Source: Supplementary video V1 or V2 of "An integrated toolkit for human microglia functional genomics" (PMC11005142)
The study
The authors differentiate human induced pluripotent stem cells into microglia-like cells (iMG) over 20 days and test them with molecular profiling and functional assays.

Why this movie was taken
It belongs to the calcium assay. Floating iMG were plated on glass-bottom dishes for three days, loaded with Fluo-4 (shown in grey; brighter when intracellular calcium rises) and imaged by widefield microscopy every 5 s. A baseline of about 1 min was recorded, then either 1 µM ATP or 0.5 mM calcimycin (A23187, a calcium ionophore used as positive control) was added. The file does not say which; V1 is calcimycin and V2 is ATP. The movie is a screen recording of single TIFF images opened one after another in a viewer; the window, buttons and cursor are not data. File names change from Experiment-126 (t0) to Experiment-128 (t54), so more than one acquisition is joined. No clock or scale bar is visible in the frames supplied.

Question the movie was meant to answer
Does Fluo-4 signal in these cells change over the recording, and if so when and in which cells?

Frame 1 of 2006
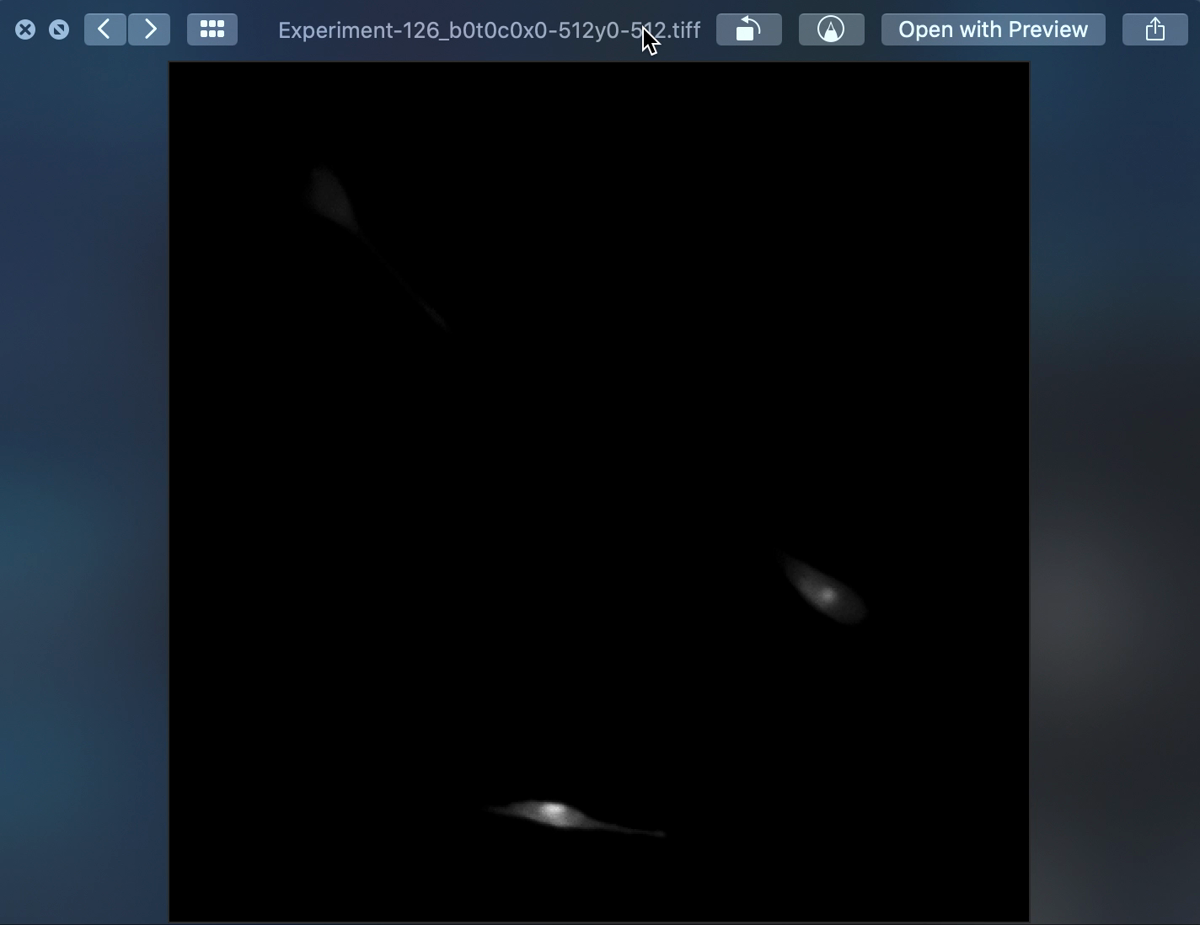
These three human iPSC-derived microglia-like cells appear to be at rest, before any stimulus, with cytosolic calcium presumably held near 100 nM, as in most resting cells. Pumps in the plasma membrane and ER maintain that level against roughly millimolar calcium outside and a filled ER store. Microglia use this gradient to sense damage. In other work, ATP leaking from injured cells opens P2X channels and activates P2Y receptors, whose Gq-coupled members release ER calcium through IP3. Calcimycin bypasses receptors by carrying calcium across membranes, so it tests the dye and the gradient rather than purinergic signalling. Which of the two will be added is not yet evident.

The cells have spread sparsely without touching, so any shared response would more likely come from the bath than from contact. One is a bright spindle with a thin process at each end, one is oval and intermediate, and one is very faint with a single long process. Their unequal Fluo-4 signal could reflect different resting calcium, but dye loading and cell thickness are equally plausible, so each cell must be compared with itself. The bright spot in the spindle and oval bodies is probably the thick nuclear region seen in widefield, not necessarily a local calcium rise.

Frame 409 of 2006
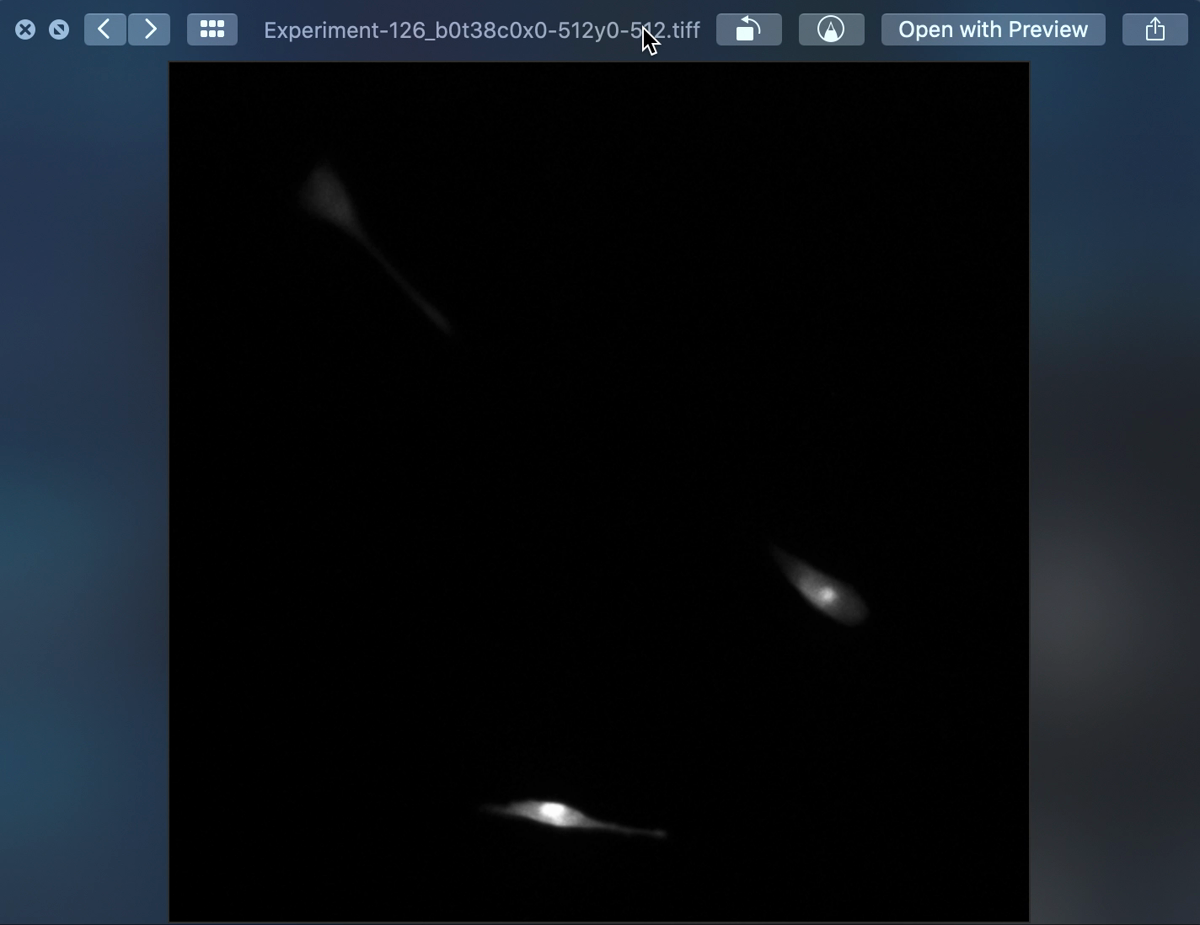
Fluo-4 signal climbs steadily in all three microglia, without a spike or a fall. If the 5 s interval holds, t0 to t38 spans about 190 s. The rise is already under way in the first images and continues past the nominal one-minute baseline with no sharp onset, so it does not mark when a compound was added. The oval cell's tapered end and the faint cell's long process become easier to see because they now exceed the visible threshold; the swelling near that process's tip stays in place, so the process did not grow.

A shared calcium rise would fit slow entry or leak outpacing the pumps, as an ionophore could cause: in Fluo-4-loaded endothelial cells, calcimycin took up to 500 s to bring signal to its peak (PMC8986705). Purinergic stimulation of iPSC-microglia with ADP gives a rapid first peak before any sustained phase (PMC8906810), and no such peak is seen here. However, regions that start equally bright brighten by nearly the same factor, about 1.7 to 1.9, whichever cell they belong to, and the dark background also lifts by t38. Independent cells rarely share one calcium gain; in this paper's other calcium recording, cells of similar starting brightness end about 1.5 to 3 times brighter. Rising illumination or gain is therefore at least as likely as calcium entry, continued dye de-esterification is possible too, and the stimulus remains unidentified.

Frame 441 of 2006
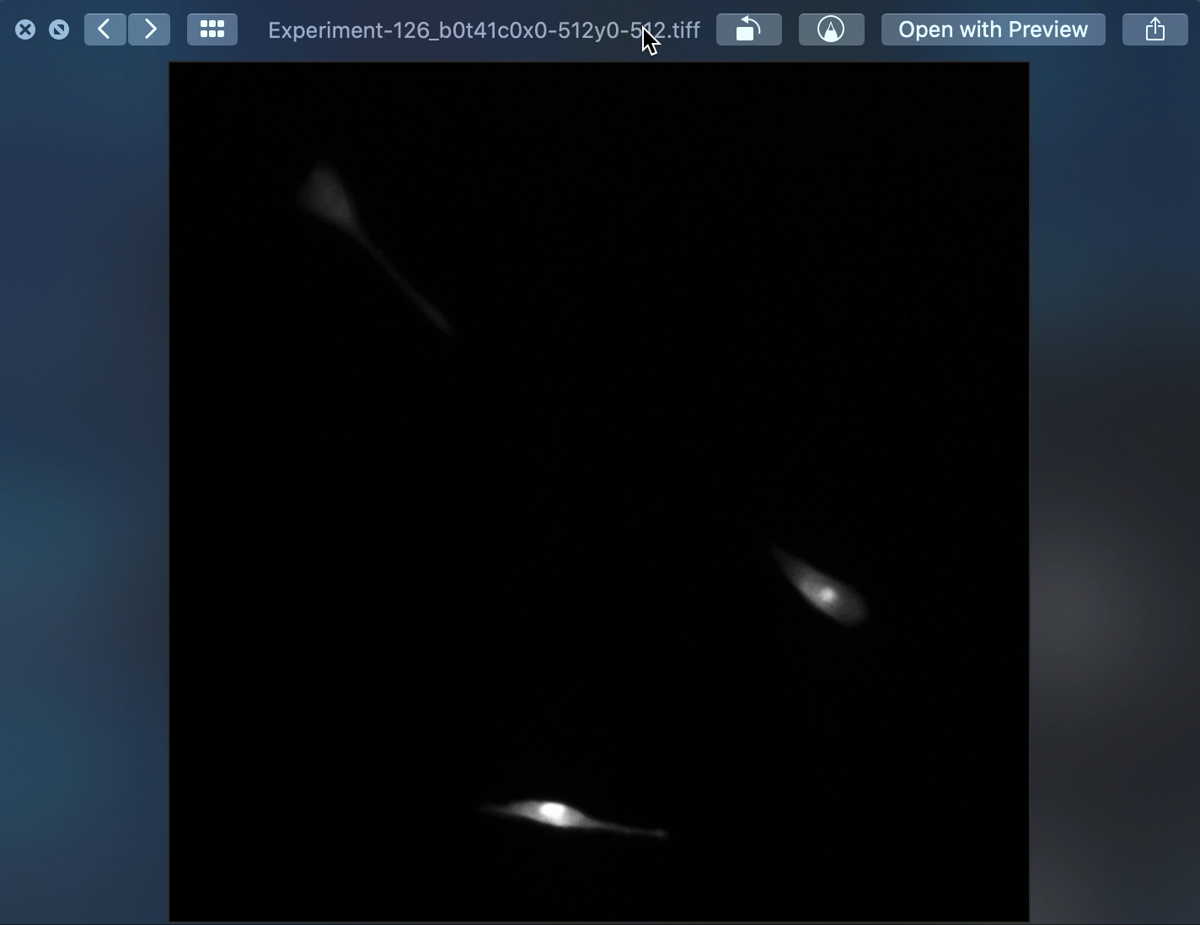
Fluo-4 signal keeps rising in the three microglia across these four time points (t38 to t41, about 15 s at the stated interval), at least as fast as before. The oval cell and the spindle's processes gain about 5%, and the faint cell's body about 12%. No cell spikes, decays or passes a wave along its process. If the signal is calcium, entry or leak still exceeds extrusion and balance has not been reached.

In other microglia, receptor-driven store release peaks quickly, so 5 s sampling should catch a large response of that kind; none appears here. The spindle cell's nuclear region is already near display white and hides its own rise, but its dimmer processes show it. The faint cell's larger gain is the first hint that the cells may not be scaling together, although so dim a cell is also the least reliable to read. This interval does not reveal the stimulus, or whether one has been added.

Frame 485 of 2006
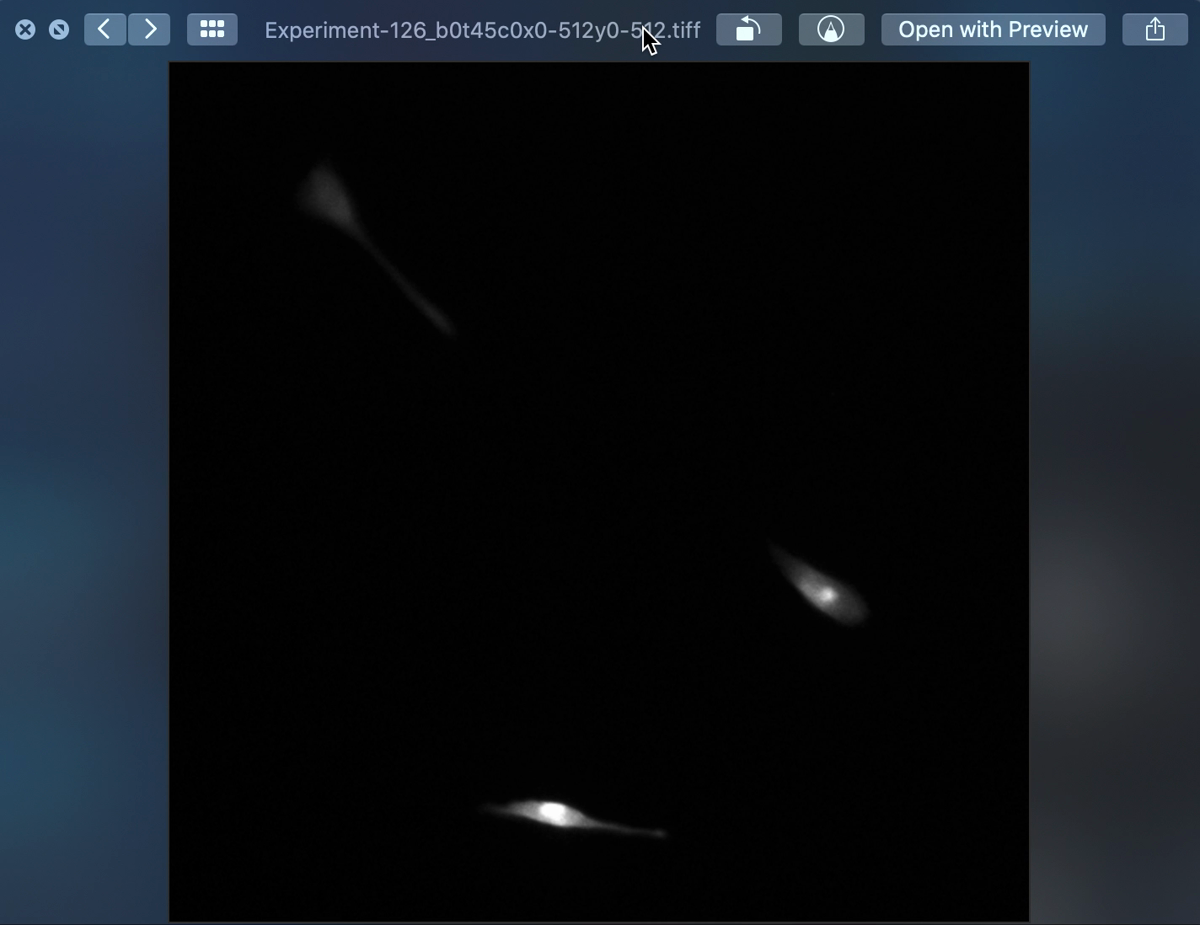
The three microglia continue their slow, shared Fluo-4 rise over the next four steps (t41 to t45, about 20 s at the stated interval). The oval cell gains about 8%, the spindle's processes about 7% and the faint cell's body about 9%, close to 2% per image and among the fastest stretches so far. The faint cell's process flickers too much from image to image to interpret. Calcium entry or leak exceeding extrusion would produce this climb, but ongoing dye de-esterification or a shared increase in illumination or gain would look the same.

The oval cell's bright spot and the cytoplasm beside it rise in proportion, so nothing suggests calcium moving into or out of the nuclear region. With no abrupt, cell-wide jump, these images still give no sign of when ATP or calcimycin was added.

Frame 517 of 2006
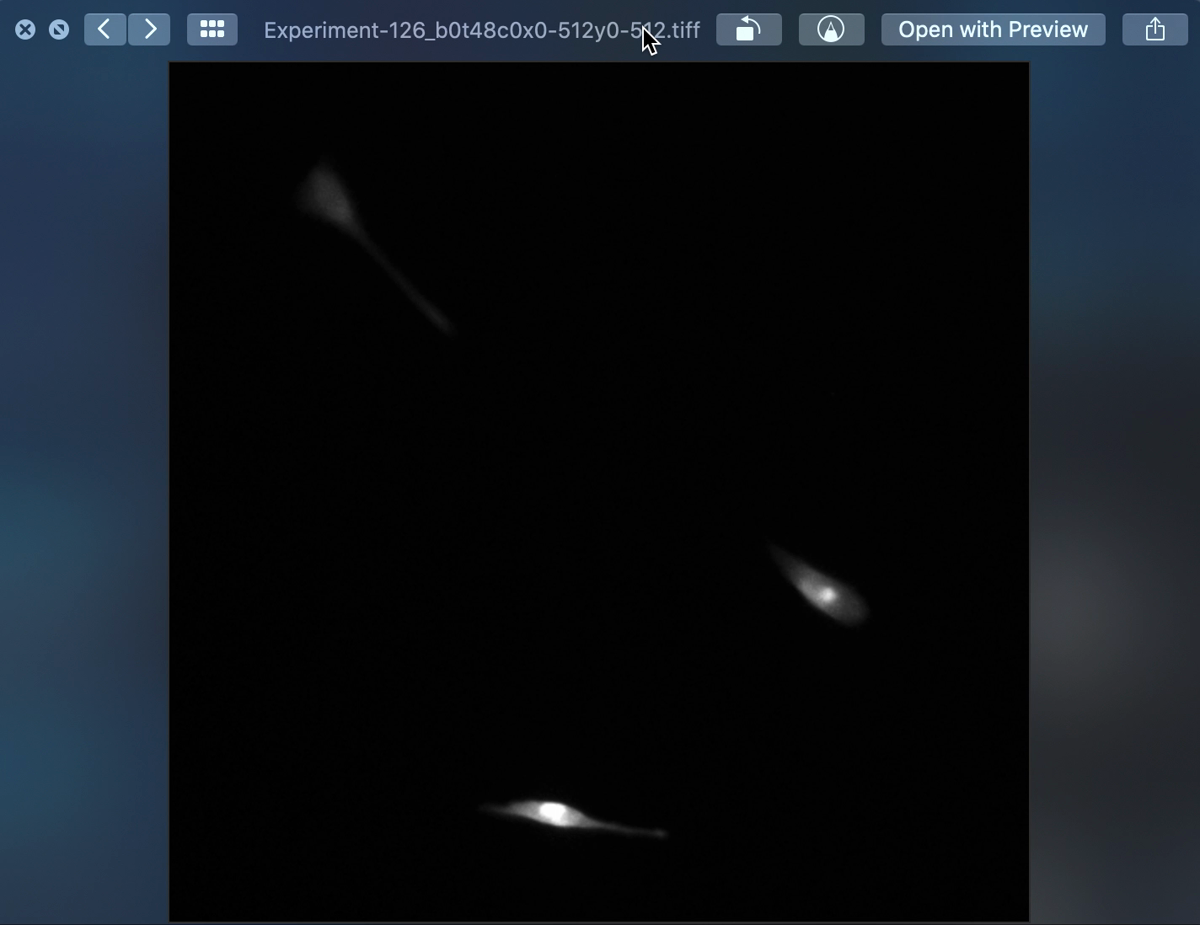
The three microglia are still brightening over these three steps (t45 to t48, about 15 s at the stated interval), perhaps slightly more slowly. The oval cell gains about 4%, the spindle's processes a few percent and the faint cell's body about 7%. Since t38 the faint cell's body has gained about 30%, against roughly 12 to 18% in the other two. A purely common change in illumination or gain would not separate the cells this way, so the faint cell may be adding a calcium or dye change of its own, with the caution that it is the dimmest.

The oval cell's bright spot and surroundings keep the same proportion, so its signal is scaling up rather than being redistributed. No cell shows a spike or a wave, and none visibly extends or retracts a process. In other work, purinergic process remodelling takes minutes, so the unchanged shape says little about whether a stimulus is present.

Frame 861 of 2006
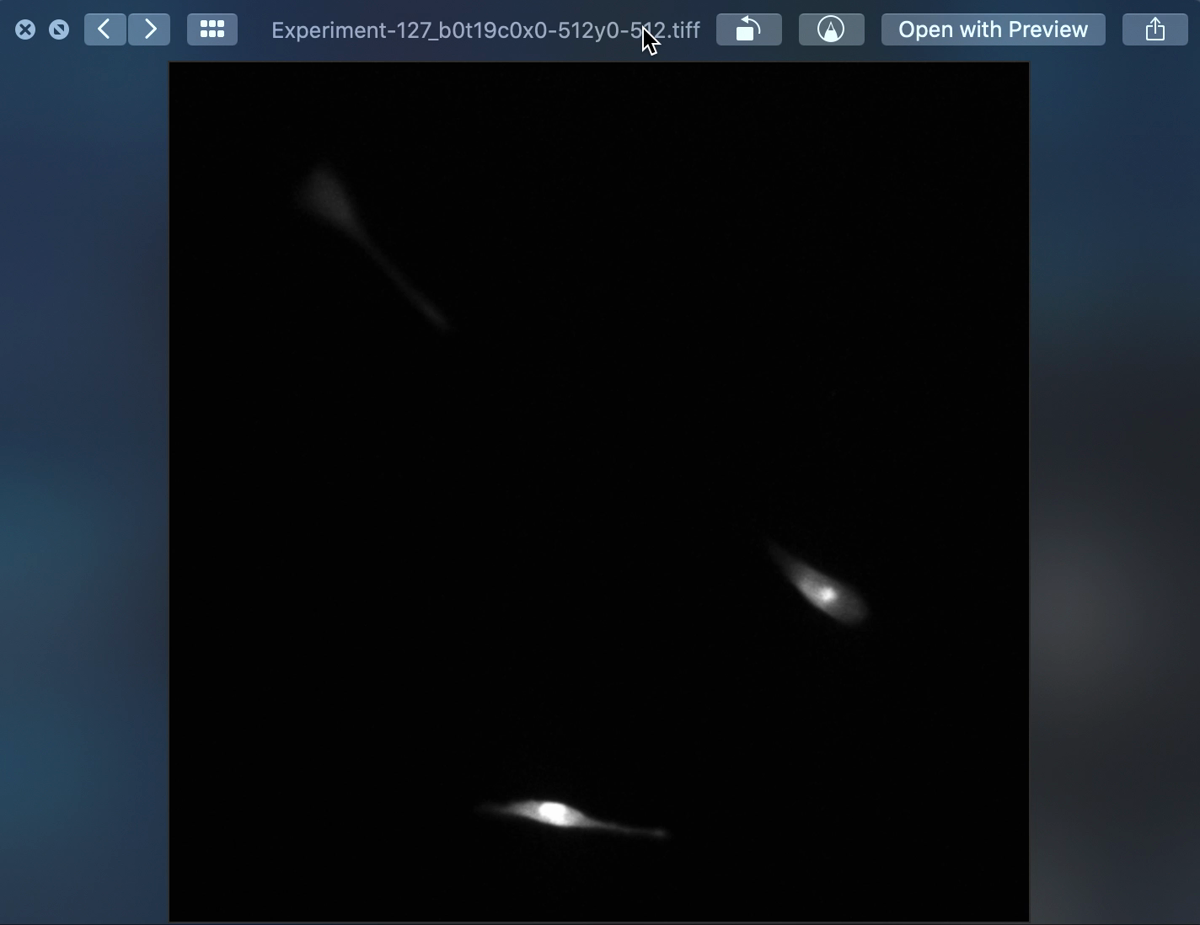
The microglia finish their shared rise and then part ways. Fluo-4 signal in the oval cell and spindle gains a last few percent until about t56 of Experiment-126 and then levels off, so a climb of nearly 300 s ends without any decay. From the end of Experiment-126 into Experiment-127 (about 30 images, roughly 150 s at the stated interval plus an unknown pause), the faint cell alone then loses signal. Its body steps up by about a tenth at the join, which may be no more than scatter in so dim a cell, and from about t5 to t13, some 45 s, falls by about a quarter. Its process dims much less, and the other two cells do not dim at all.

This divergence rules out a single gain change as the cause of the fall. Calcium clearance or dye loss in that cell could explain it; bleaching should have dimmed the others, and simple defocus should spread the body's light rather than remove over a quarter of it. The faint process's tip also begins to draw back toward the body, by about 3% of its length, which is only suggestive so far.

The join brings no large jump in any cell, although a brief response could fall in the pause. The plateau could be calcium settling at a new balance after slow entry, or the end of a shared illumination or dye drift. The stimulus remains unidentified.

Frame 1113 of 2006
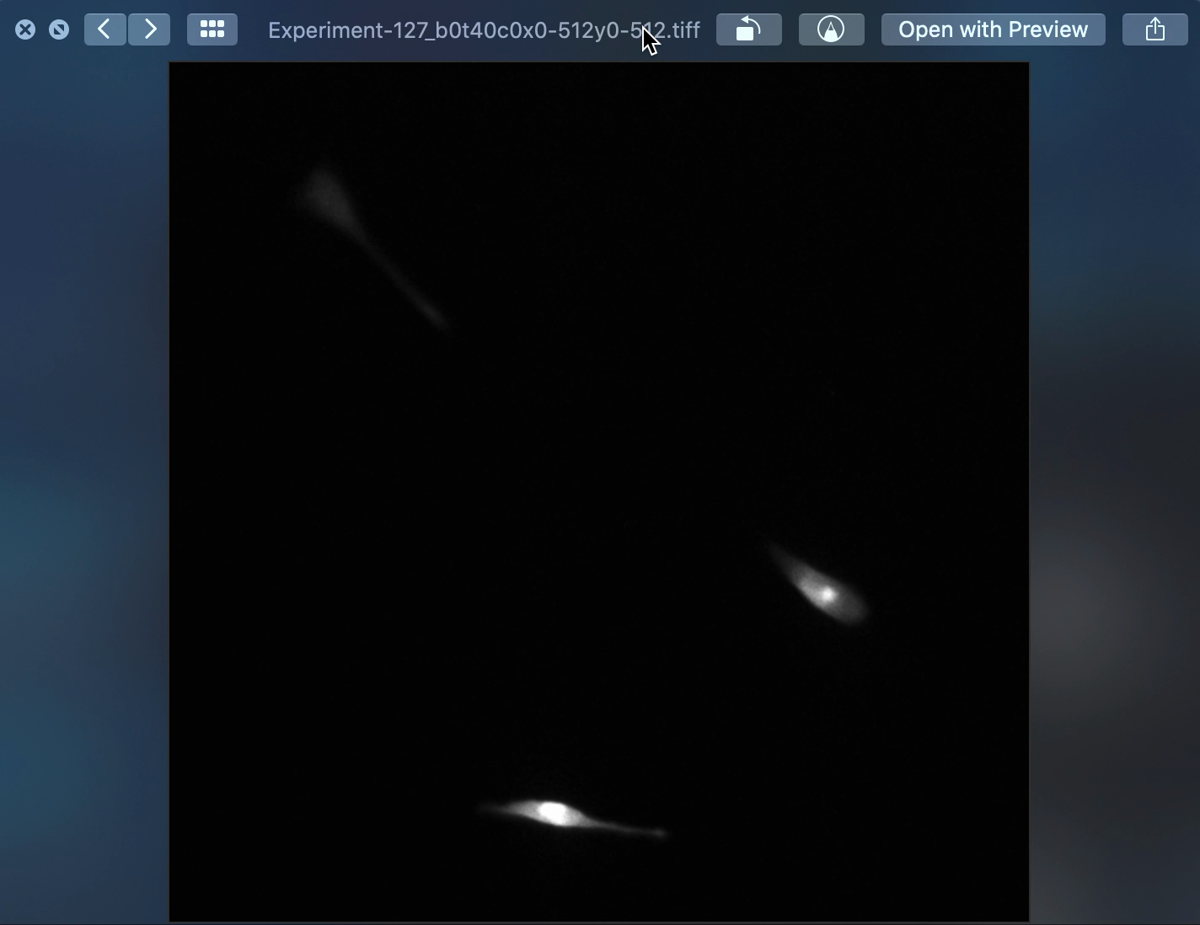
The three microglia hold calcium near the level they reached earlier, with no abrupt sign of ATP or calcimycin acting. From t19 to t40 of Experiment-127, about 105 s at the stated interval, no cell shows a spike or a wave. The oval cell creeps up by about 5% throughout its body and tapered end, the spindle by 1 to 3%, and the faint cell ends a few percent dimmer, so its steep fall has stopped. Calcium entry and extrusion are probably close to balance. A strong receptor-driven transient is absent, although ATP may simply fail to excite these cells.

This flat stretch does not exclude an ionophore added earlier. In Fluo-4-loaded endothelial cells, calcimycin brought signal to a peak over as long as 500 s and then to a sustained plateau (PMC8986705), so a plateau can itself follow slow entry. An effective addition within this stretch would be expected to show at least the beginning of a rise in every cell.

The faint cell's process tip lies a little nearer its body again, continuing the slow inward movement. The oval cell's bright spot stays fixed. It is small for a whole nucleus, so my earlier nuclear reading is uncertain; dye trapped in perinuclear organelles or concentrated in a nucleolus is equally possible.

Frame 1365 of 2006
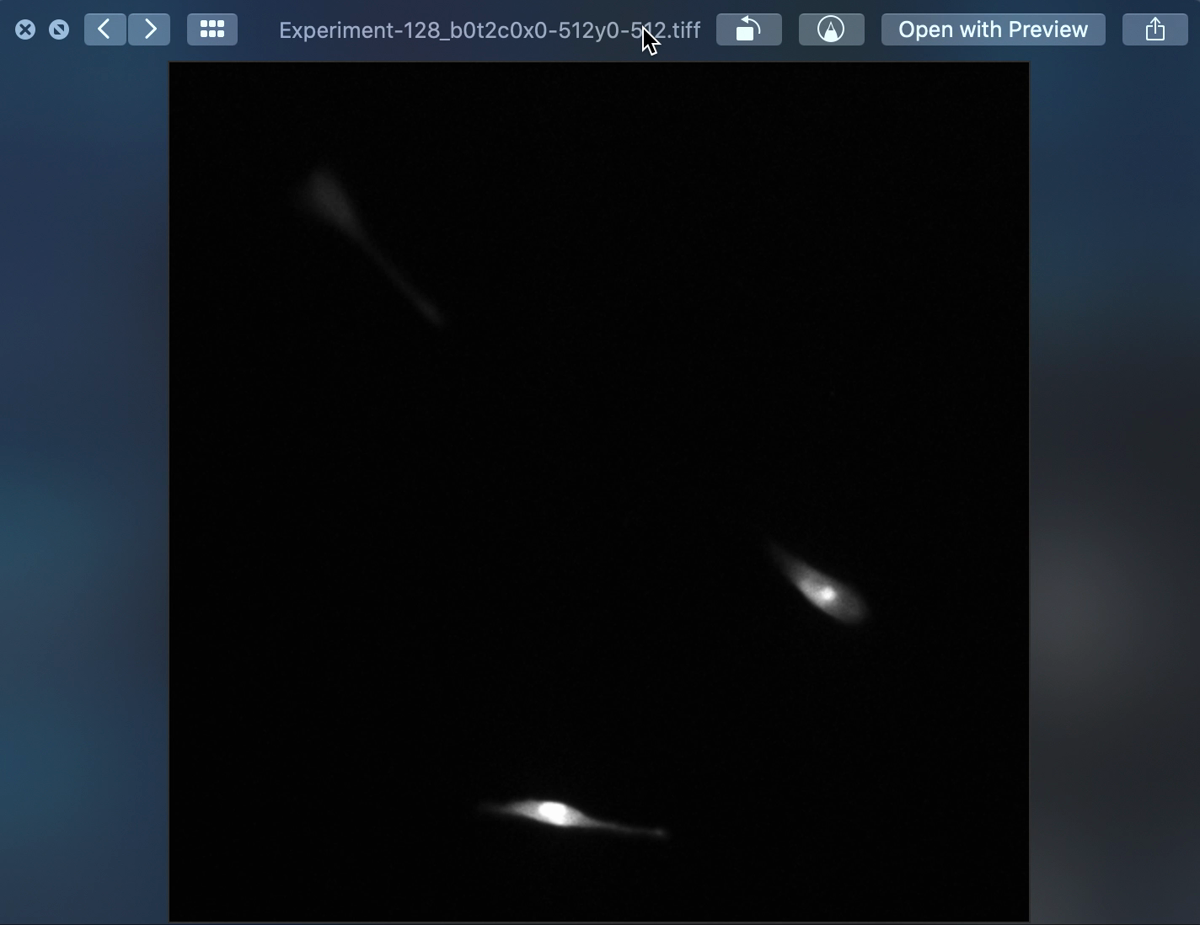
The three microglia keep calcium near the same level through the end of Experiment-127 and into Experiment-128 (t40 to t58, then t2). The oval cell continues to gain, about 5% in all, with roughly half of it as a step of 2 to 3% across the second join. The spindle and the faint cell's body do not share that step; the faint cell's process dims by about 4%. A gain change at the restart would have touched every cell, so the oval cell probably went on rising during the pause.

The step is too small for the store release that ATP typically triggers through P2Y receptors, and by t2 nothing follows it. A compound added in the pause has therefore produced no clear response yet, although an ionophore can act more slowly than a receptor agonist. The faint process's tip has drawn in by another 3% or so of its length. With the swelling at its end moving inward as well, this looks like slow retraction rather than a thin tip fading from view.

